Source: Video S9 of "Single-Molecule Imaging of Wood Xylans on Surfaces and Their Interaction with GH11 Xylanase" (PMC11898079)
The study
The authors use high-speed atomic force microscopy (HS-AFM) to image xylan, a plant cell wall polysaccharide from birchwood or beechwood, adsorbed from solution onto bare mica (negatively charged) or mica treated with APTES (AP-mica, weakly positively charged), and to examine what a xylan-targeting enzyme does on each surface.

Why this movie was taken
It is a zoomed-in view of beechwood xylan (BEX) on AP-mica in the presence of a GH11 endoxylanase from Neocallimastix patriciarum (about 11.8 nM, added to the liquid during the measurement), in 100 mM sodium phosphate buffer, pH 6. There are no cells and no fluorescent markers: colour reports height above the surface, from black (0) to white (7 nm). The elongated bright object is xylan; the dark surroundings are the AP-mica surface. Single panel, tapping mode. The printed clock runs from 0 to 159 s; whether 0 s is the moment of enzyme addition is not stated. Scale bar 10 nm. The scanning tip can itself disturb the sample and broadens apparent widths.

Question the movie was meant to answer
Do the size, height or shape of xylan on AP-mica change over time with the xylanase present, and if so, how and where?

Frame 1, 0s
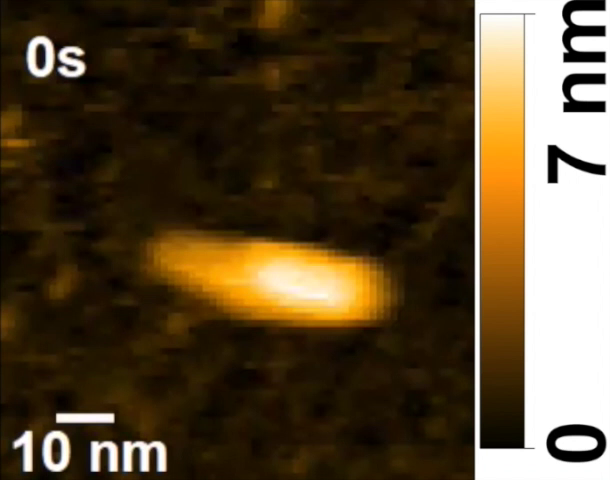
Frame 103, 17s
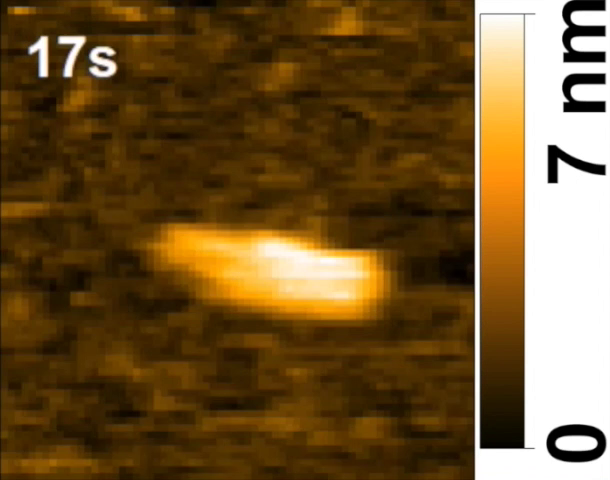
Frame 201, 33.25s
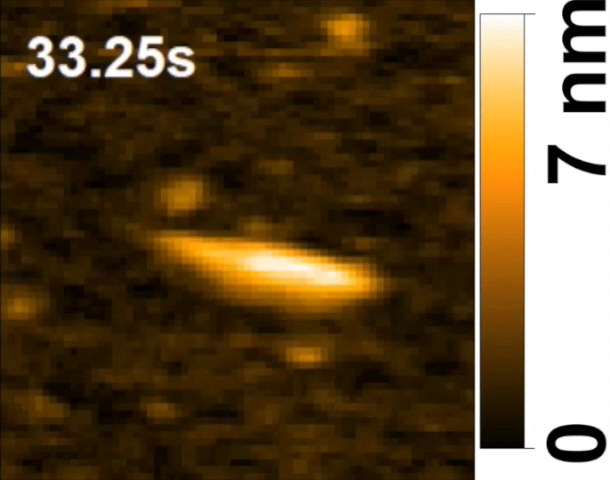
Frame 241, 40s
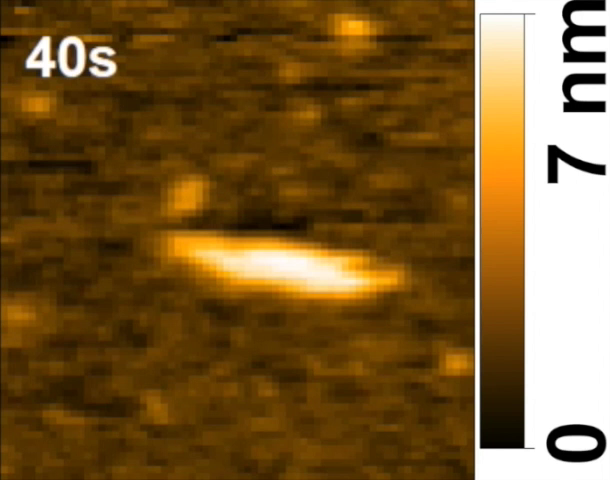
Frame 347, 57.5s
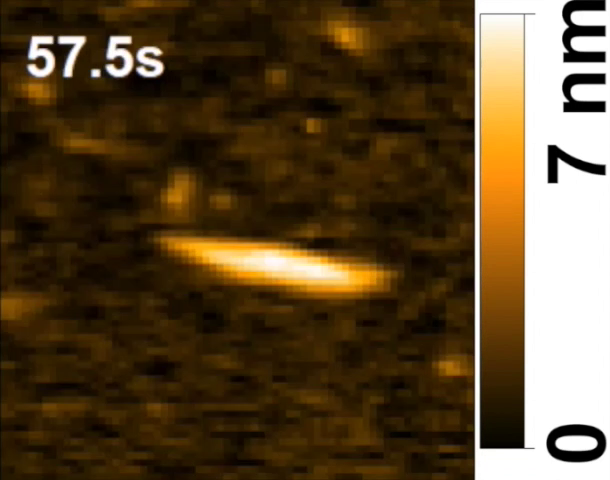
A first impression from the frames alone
The height profile along the aggregate reverses: the highest part moves from the thick half toward the originally tapering half. Frames: at 0-18 s the highest part lies in the thick half. At 81.5, 92.75, 109 and 154.25 s it lies in the middle or in the originally tapering half, and at 81.5 and 154.25 s the former thick half is a lower, broad plateau. This is a comparison within each image, so rescaling of the display cannot produce it. It also holds between broad-looking scans (0-18 s and 154 s), so a sharper tip alone is a poor explanation. Inference: chains at the thick end flattened, spread, moved or were lost. This is among the better candidates in the movie for a real structural change, and it is on the end that frays. Repacking, tip pressure and GH11 trimming all remain possible.

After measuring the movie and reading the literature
One xylan bundle's taller end levels down
In one xylan bundle filmed with a xylan-cutting enzyme, a clearly taller end became level with the rest within about 80 seconds, but another lopsided bundle filmed with enzyme stayed lopsided, so neither the cause nor any general rule is shown.

Three tests this claim needs could not be run: a no-enzyme rod filmed at the same close zoom, a change of tip force, and raw heights. A fourth came out against any general rule: in S10, also beechwood xylan with enzyme but in a wider field, a lopsided rod went from 0.76 to 0.71 over 109 s and did not level. The finding is therefore about one rod.

That rod begins lopsided. Its tapering half stands at 0.78 of its thick half for the first 9 s. The ratio climbs to 0.88 by 27-40 s, 0.97 by 60-80 s, and then stays near 1.0, with a time constant near 40 s. A separately written tracker found the same, 0.77 to 0.99. The highest point moves by about 8 nm, but along a nearly flat top, and late frames scatter on both sides of 1. The early asymmetry is lost for good; "reversal" is too strong, and the half-volumes never cross.

The movie is rescaled frame by frame, which a within-frame ratio survives. Tip change is the serious artefact. Width jumps at about 18.7, 27 and 141 s. The last jump leaves the ratio unmoved. The two early ones coincide with part of the rise, although some of it came just before, and about half of the whole change comes gradually at 28-80 s.

Figure 3d, apparently on a fixed scale, suggests by eye that the thick half came down while the taper hardly changed. That, with slight retraction and a side strand at the thick end, makes removal or displacement of upper chains the best reading. It is inference.

Cause is untested. In no-enzyme S12 a lopsided rod held 0.81 to 0.80 for 46 s and a long rod 0.89 to 0.91 for 71 s, but one touching rod wandered across 1. These controls use a wider field, so each rod is scanned less densely. Enzyme, tip force, or both would fit. S7's apparent levelling is two rods merging; S8 moves both ways.

The paper shows the dimming in Figure 3d and total volume in Figure S5 without describing the profile; untreated rods with bright ends appear in Figure S3. Uneven height loss along fibrils under enzymes is known for cellulose (PMC4828794). What is new is one measured time course in one rod.

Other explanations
(a) Tip force scraping or pressing down the tallest part, with no enzyme needed: about 35% as the sole cause of a real change. For: S9 is a close zoom (about 88 nm field, scale bar) with more scans per unit area than S10 (400 nm), where a lopsided rod with enzyme did not level; the authors concede tip distortion. Against: the authors call no-enzyme assemblies stable, and S12 rods keep their asymmetry, but at 150 nm field.
(b) Tip-shape change: about 20% as main cause, likely a partial contributor. For: part of the rise coincides with narrowing near 18.7 and 27 s. Against: some rise comes earlier, the rest is gradual, and the 141 s jump leaves the ratio alone.
(c) Repacking or sliding of chains to the thin half: about 15%. For: displayed left height rises slightly. Against: rescaling would do that; Figure 3d shows no matching gain by eye.
(d) Ordinary wandering of rod profiles, contact or merging: about 10%. For: one touching no-enzyme S12 rod and S8 segments cross 1. Against: the S9 change is large, one-way and lasting.
(e) Display scaling: under 3%.
(f) Enzyme sitting on the thick end and leaving: under 10%; no discrete event isolated.
These overlap and need not sum to 1.

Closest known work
PMC11898079 (source, opened) is nearest: same rod, shrinkage and volume reported, and the levelling is visible in Figure 3d. Left as new: only the measured end-to-end ratio and its time course in one rod. It also cites work on xylan crystals attacked at accessible edges first, then centres (cited paper not opened). PMC4828794 (opened, passages): AFM of cellulose with EG and CBH I/beta-glucosidase; local height loss, region-dependent degradation and peeling along one fibril over hours; different polymer and enzymes. PMC5815216 (opened, passages): LPMO and Cel7A on cellulose ribbons; height falls while width rises as ribbons split; different system. PMC9442579 (cellulase clusters) seen in search only. Six searches found no report of levelling of a xylan rod.

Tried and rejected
Absolute height or volume from the movie: rejected, frames are rescaled. Background roughness as a height ruler: rejected, changes with tip sharpness and particles. Half-volume ratio: confounded by side branch and width; it does not cross 1. Width correlation after 27 s (Spearman -0.26): both drift with time. S7 "levelling" 0.68 to 0.90: rejected as a repeat because two rods merge. S11 track 0.86 to 0.99: probable tracker identity switch. Could not be run: matched-zoom no-enzyme series, tip-force series, raw heights; none is among the movies I opened.

